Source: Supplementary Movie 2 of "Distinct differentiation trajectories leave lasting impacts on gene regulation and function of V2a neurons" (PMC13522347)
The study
The authors differentiate human pluripotent stem cells toward V2a interneurons (excitatory neurons of hindbrain and spinal cord) through two kinds of progenitor, neurectoderm progenitors (NEP) or neuromesodermal progenitors (NMP), and compare the resulting cultures.

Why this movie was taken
It is part of the comparison of spontaneous activity in NEP- and NMP-derived cultures as they mature. The label reads "d23 NMP": an NMP-derived culture at day 23. Cells were dissociated at day 19 and replated at uniform density in a 96-well plate; the culture is mixed (V2a neurons, motor neurons, other interneurons), not purified. No drug or stimulus is described. Cells are loaded with the calcium dye Fluo4-AM (brighter when calcium rises), shown in a false-colour scale that appears to run from black/purple (dim) to orange/yellow (bright). Single panel, 10x, 2 frames per second for 1 min (clock printed, 0 to 60 s). No scale bar; the stem cell line is not stated for this movie.

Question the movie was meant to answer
Is there spontaneous calcium activity in this culture at this age, and if so, how is it distributed across cells and over time?

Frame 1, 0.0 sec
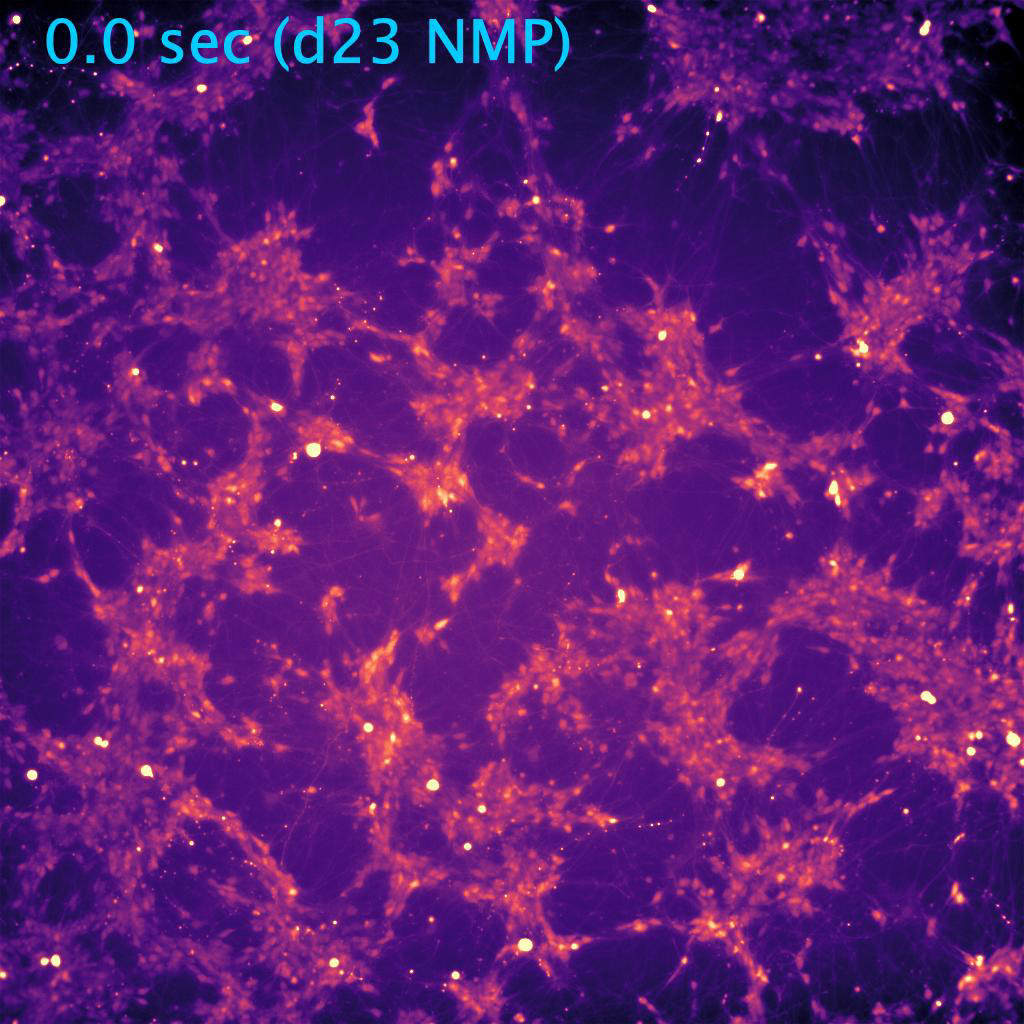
Four days after replating, these NMP-derived spinal-type neurons have re-aggregated and are rewiring. Somata crowd into clusters and cords joined by cellular bridges, while fine neurites cross the nearly cell-free gaps, giving the culture a physical scaffold for a network. V2a neurons normally release glutamate to excite motor neurons and other interneurons; here they are mixed with those partners, so a Fluo-4 signal cannot be assigned to one cell type. When a neuron fires, voltage-gated calcium channels open and Fluo-4 in the soma brightens quickly, then fades over a second or more as pumps and exchangers clear the calcium. In developing spinal cord, such spontaneous activity arises from intrinsic excitability, gap junctions and early synapses, often before mature circuits form. The minute of recording asks whether cells here fire alone, in local groups or together.

At this instant most somata share a similar intermediate signal, with scattered brighter cells and no cluster standing out as jointly active. One frame cannot separate a transient from high resting calcium, uneven dye loading or cell stacking. The round, saturated bodies are probably dying, calcium-overloaded cells or debris, and the rows of bright beads between clusters may be varicosities or fragmenting neurites; steady brightness over the minute would argue against firing.

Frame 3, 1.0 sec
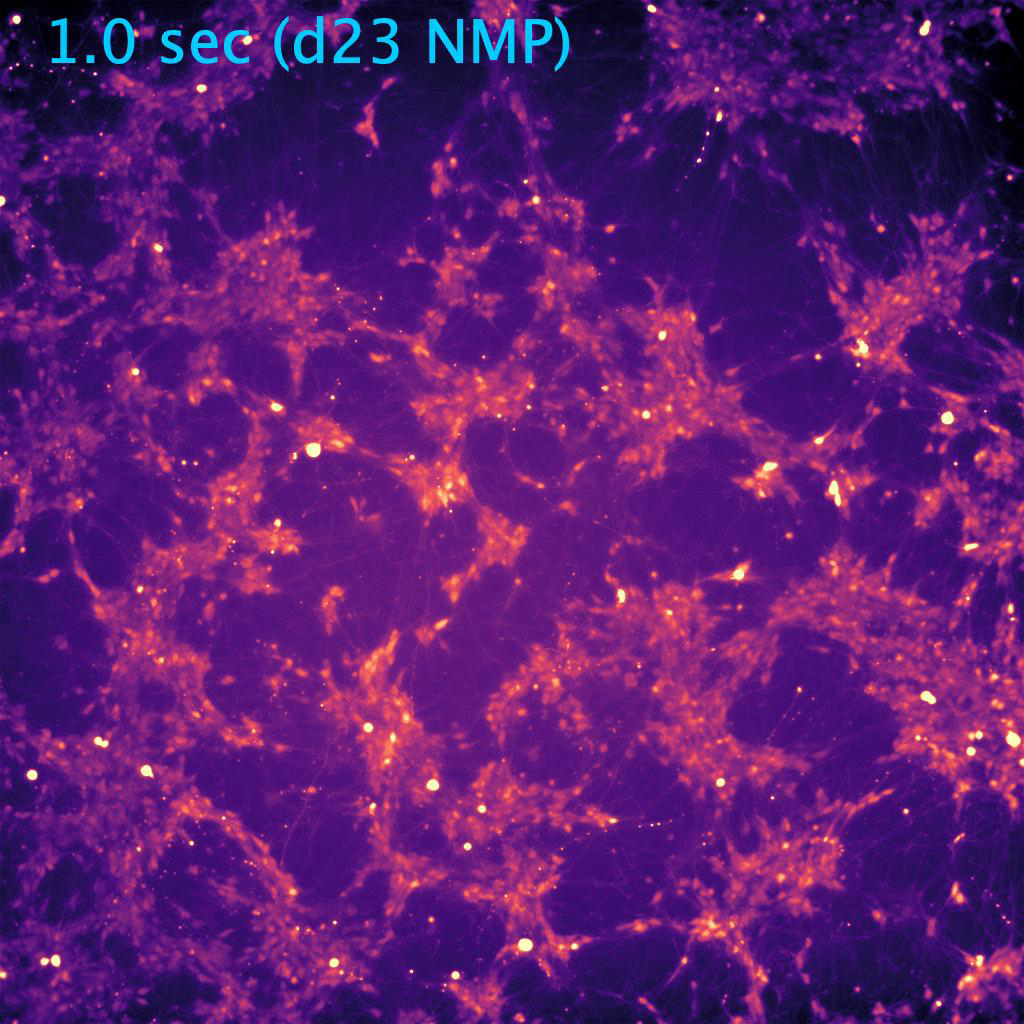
Activity is already starting along one side of the culture, as a few strongly firing neurons and as a weak rise shared by the cells around them. By 0.5 sec, one cell in the bridge between the right-hand clusters has brightened sharply, together with its tapering process, and it remains bright at 1.0 sec. The probable cause is a spike or short burst opening voltage-gated calcium channels in the soma and proximal neurite; calcium then outlasts the electrical event because clearance and dye unbinding are slow. A second neuron, at the edge of a cluster farther right, rises more gradually through 1.0 sec.

The packed somata at the right margin rise too, by about 5% between 0 and 1.0 sec, and the upper-right cluster by about 3%, while clusters elsewhere do not. So the strong cells sit inside a region receiving some shared drive, probably synaptic or through gap junctions, although the bridge neuron could still be firing on its own. The round, saturated bodies and the cell-free gaps do not rise, which argues against a lamp or focus change.

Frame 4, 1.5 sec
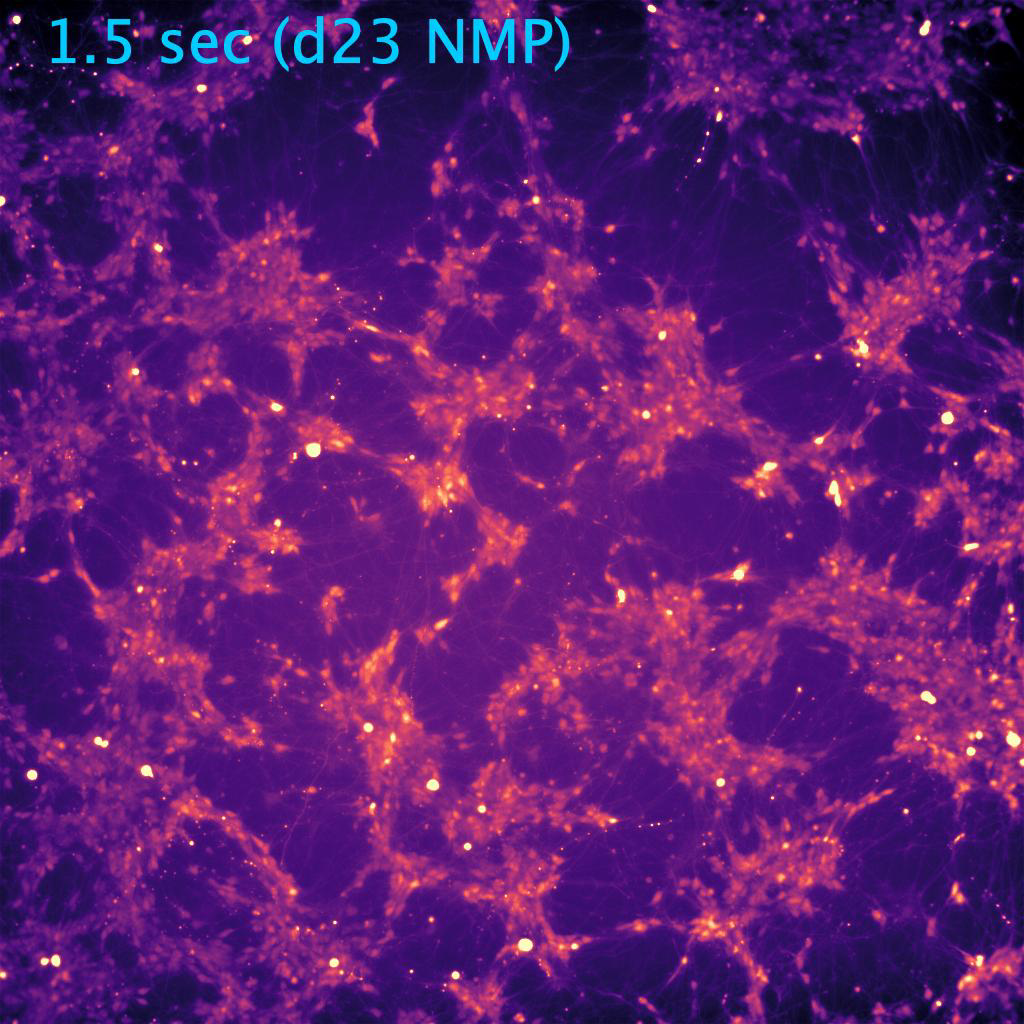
The activity now appears on the opposite side of the culture, again as strong single neurons within a weaker regional rise. On the left side, an elongated cell in the cord linking a large cluster to the central network brightens between 1.0 and 1.5 sec, along with the thin processes extending from both its ends. Calcium rising in soma and neurites within one frame suggests a spike that spread through the cell and opened voltage-gated channels along it; half-second sampling cannot show where the rise began. A second soma, in a looser group farther up and to the left, also brightens.

The large cluster between these two cells begins to rise faintly in the same frame, and so does the far left edge, while the right margin has passed its peak. The centre between them has not yet risen, so this is not a simple front passing from neighbour to neighbour; long neurites or a separate local start are more likely. The bridge neuron that fired by 0.5 sec is still bright, consistent with slow calcium clearance or continued spiking.

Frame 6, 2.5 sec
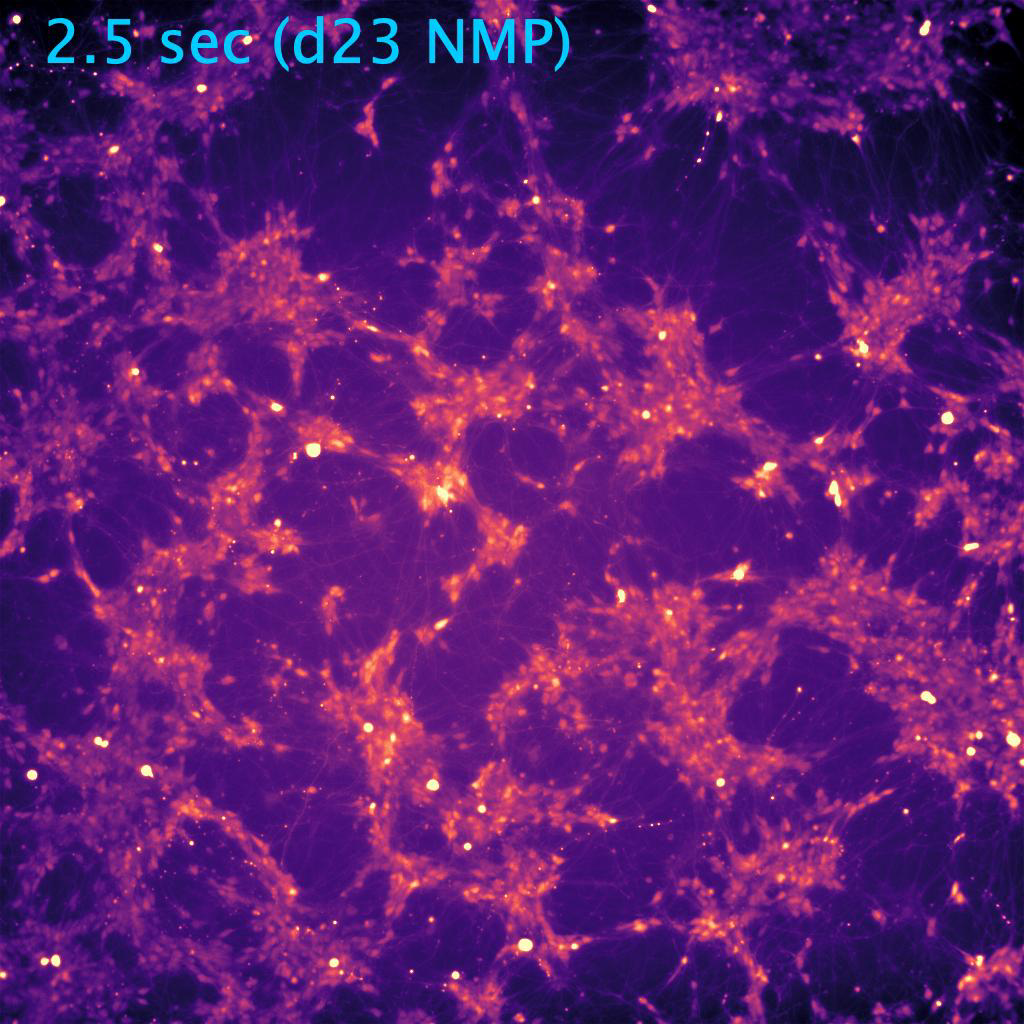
The weak rise now becomes a culture-wide event: between 1.5 and 2.5 sec the upper-left, lower-central, ring-shaped and central clusters all gain calcium, each by roughly 5 to 8%, while the right margin is already falling. The rise is shared by many packed somata and by cells in the cords, and is absent from the gaps and from the saturated bodies. Network bursts relayed between clusters by neurites are the likely cause, with each soma probably firing only one or a few spikes.

A minority of cells respond much more strongly. In the compact knot where several cords converge, at least one soma climbs over two frames and is strongest at 2.5 sec, which suggests a burst; overlapping somata at 10x limit a finer reading. A soma at the edge of the large left-hand cluster rises from 1.5 sec and is bright by 2.5 sec. Both fire as their surroundings rise, so shared drive is plausible. The right-hand bridge neuron is still bright two seconds after onset, which continued spiking or slow clearance could explain.

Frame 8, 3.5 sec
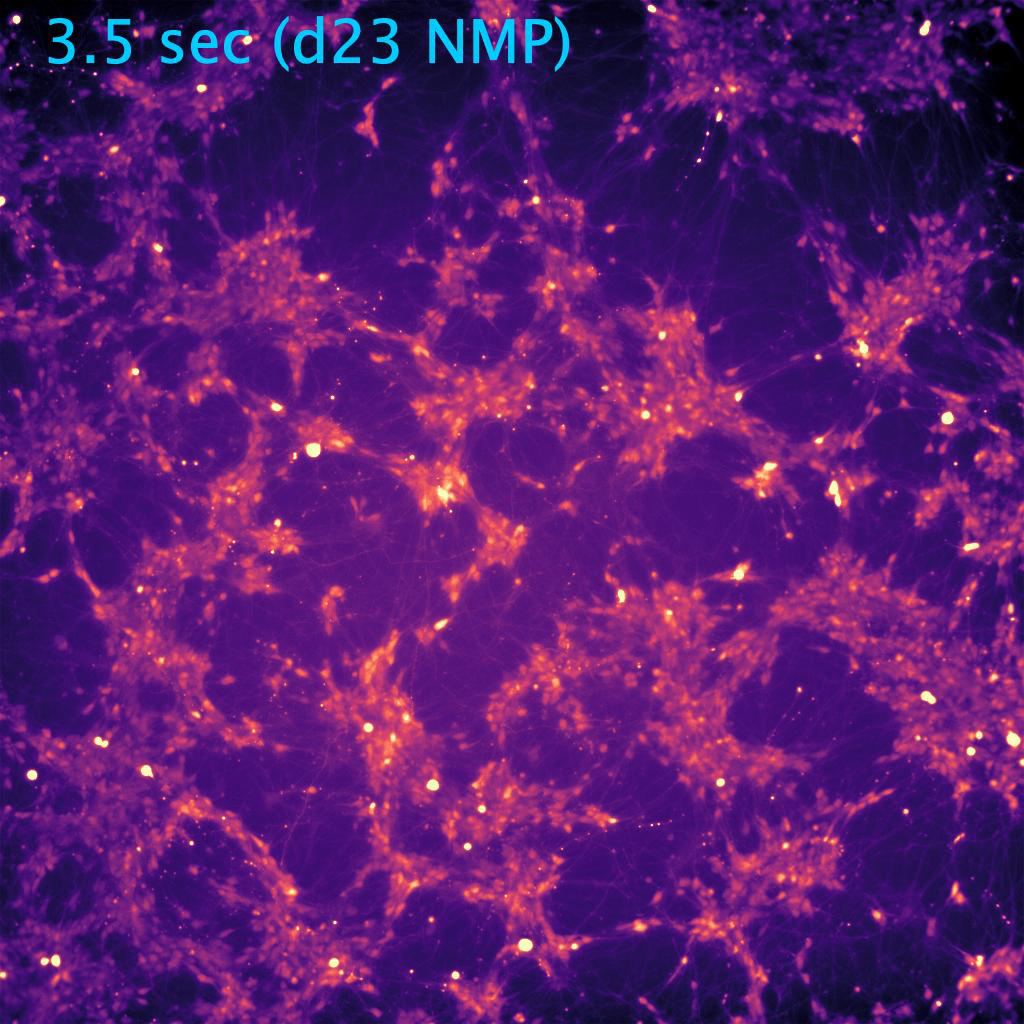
The first culture-wide event is now ending in most places while it reaches the last clusters. The large cluster above and right of centre peaks at 3.0 sec, and the lower-left cluster, the last to join, rises between 2.5 and 3.5 sec as the upper-left, central and ring-shaped clusters fall. The clusters therefore fired in sequence over about 2.5 seconds, starting from the right margin, rather than all at once. Such staggering fits conduction and build-up of excitation inside each cluster before it triggers the next.

At the right-hand margin of the cluster above and right of centre, a single soma jumps to high calcium at 3.0 sec and holds it, far above the modest rise of its neighbours, so some neurons turn the shared drive into a strong burst. The somata around it dim within a second, whereas the strong responders recover more slowly: the knot and the bridge neuron have lost only a little signal by 3.5 sec. That difference fits few spikes in most cells and many spikes, with heavier calcium loads to clear, in the bright ones.

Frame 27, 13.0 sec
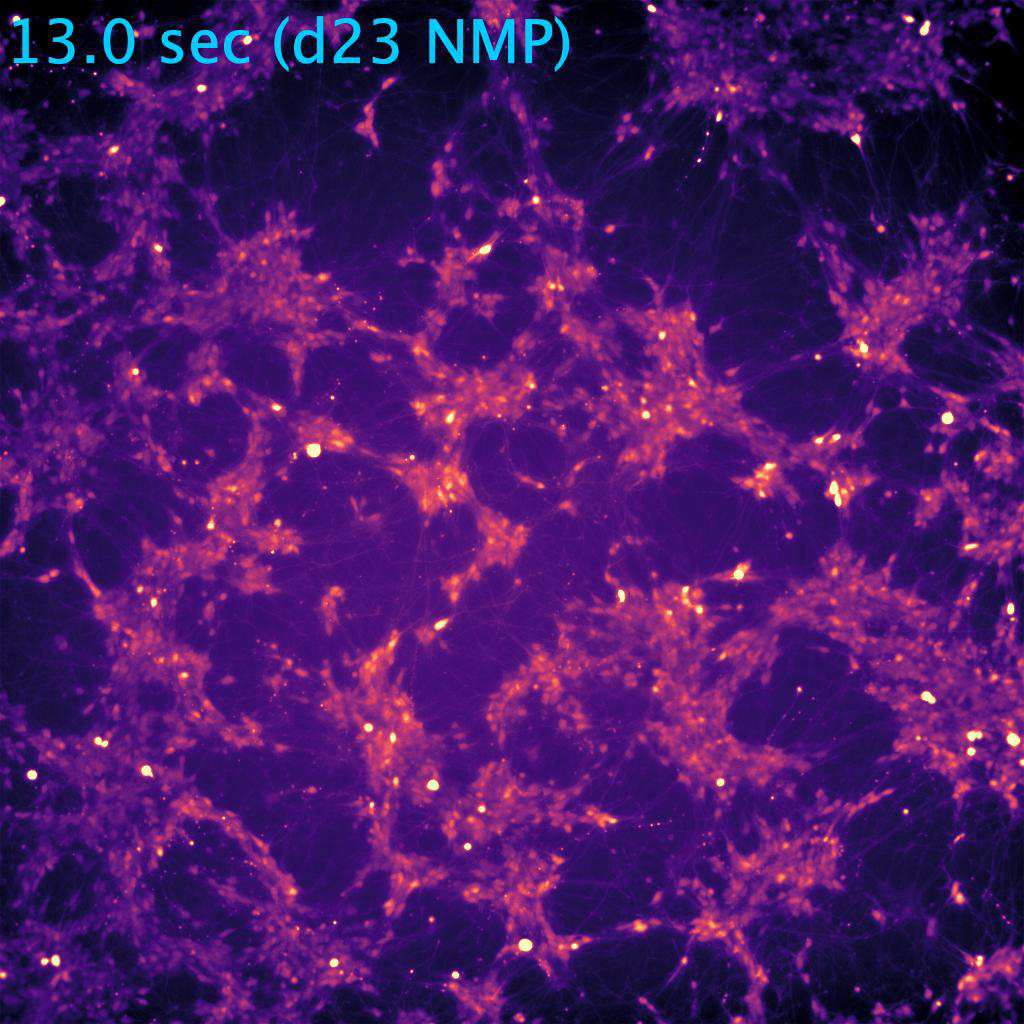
The culture-wide event has recurred, so the network has a rhythm and not just scattered firing. After the fall to about 6 sec, most clusters rise together again near 7.5 sec, fall to a low at about 10.5 sec, and rise once more at 12.5 to 13.0 sec. The order changes: the central clusters lead the right-hand ones near 7.5 sec, and the lower-central clusters run ahead near 11.5 sec. A shifting lead suggests that no fixed pacemaker drives the culture.

Strong single-cell transients also occur outside these events. At the upper edge of the ring-shaped cluster, two nearby somata switch on together by 10.5 sec, when their cluster is near its lowest signal, and stay bright at 13.0 sec; local coupling or a shared input could pair them. A tapered neuron in the upper central network brightens at the same time. The right-hand bridge neuron, which had been fading for nine seconds, fires again at 10.5 sec. A soma just above the central knot joins at 12.5 sec, with the culture-wide rise. The steady dimming beneath these events is probably bleaching.

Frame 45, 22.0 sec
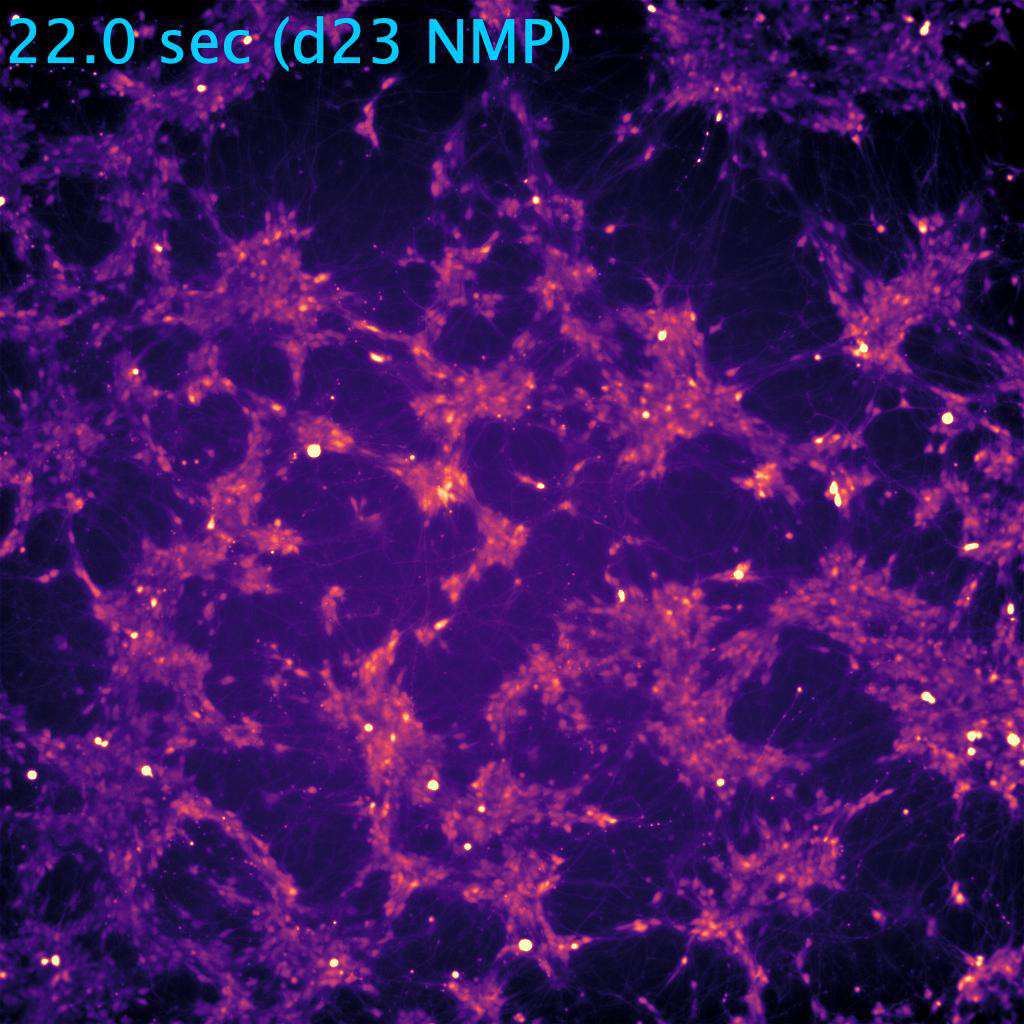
The network rhythm continues, with culture-wide rises near 17 and 21.5 sec, about four to five seconds apart. The latest begins in the cluster above and right of centre at 20.5 sec, reaches the ring-shaped and lower-central clusters by 21.0 sec, the upper-left cluster by 21.5 sec and the upper-right and lower-left clusters by 22.0 sec, so excitation apparently spreads outward from the middle this time.

The brightest soma of the central knot fires again at about 14 sec and at 21.5 to 22.0 sec. A neighbour in the knot follows its own, faster schedule, so the knot is not one unit. The elongated cord neuron that fired at 1.5 sec is active within half a second of both knot bursts, and a second elongated neuron beside it fires for the first time at 22.0 sec. Shared input to the knot and cord is plausible.

The slender neuron lying almost alone in the gap beside the knot fires at 13.5 sec and then clears calcium through 22.0 sec. It needs no packed neighbours to be active, although neurites could supply input. The ring-cluster pair and tapered neuron have largely recovered.

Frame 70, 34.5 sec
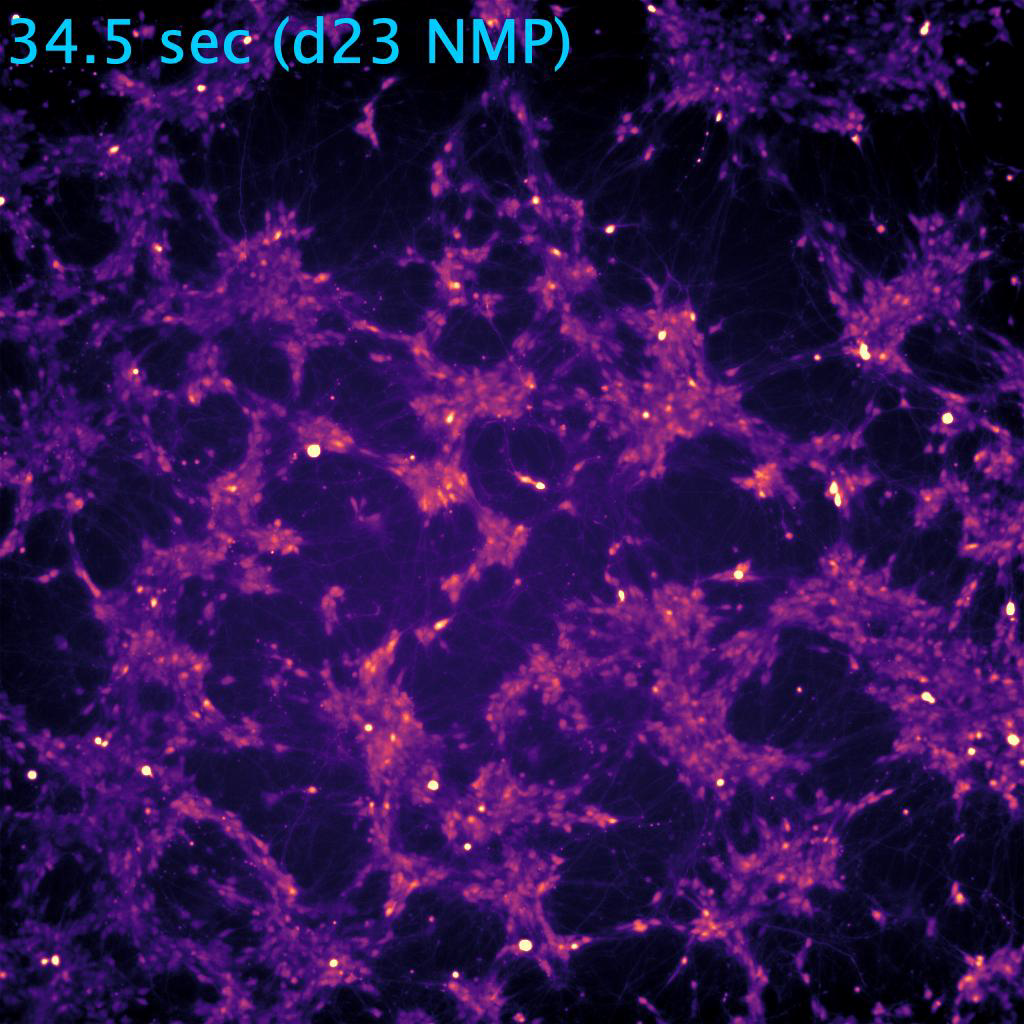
The rhythm persists with rises near 28, 31 and 34.5 sec, but it becomes less uniform, because clusters now skip events or take different turns. The upper-left cluster barely joins near 28 sec and rises strongly at 30.5 sec, while the top-right cluster does the reverse; both take part around 34 sec. The clusters thus behave as modules that are coupled but can miss a cycle, perhaps while still refractory or because the excitation reaching them is too weak.

Strong responders keep their own timing. The slender, nearly isolated neuron beside the central knot fires again at 27 to 27.5 sec, holds high calcium until about 32 sec, and has a small renewal at 34.5 sec. Because it stands apart, it is good evidence that one cell can fire repeatedly. A soma alone in the gap above the central network steps up at 28 and 32 sec and again by 34 sec, as though successive bursts add calcium before it is cleared. The brightest knot soma and the second cord neuron have recovered. An elongated cell near the right edge loses calcium gradually from 31.0 sec, consistent with slow clearance.

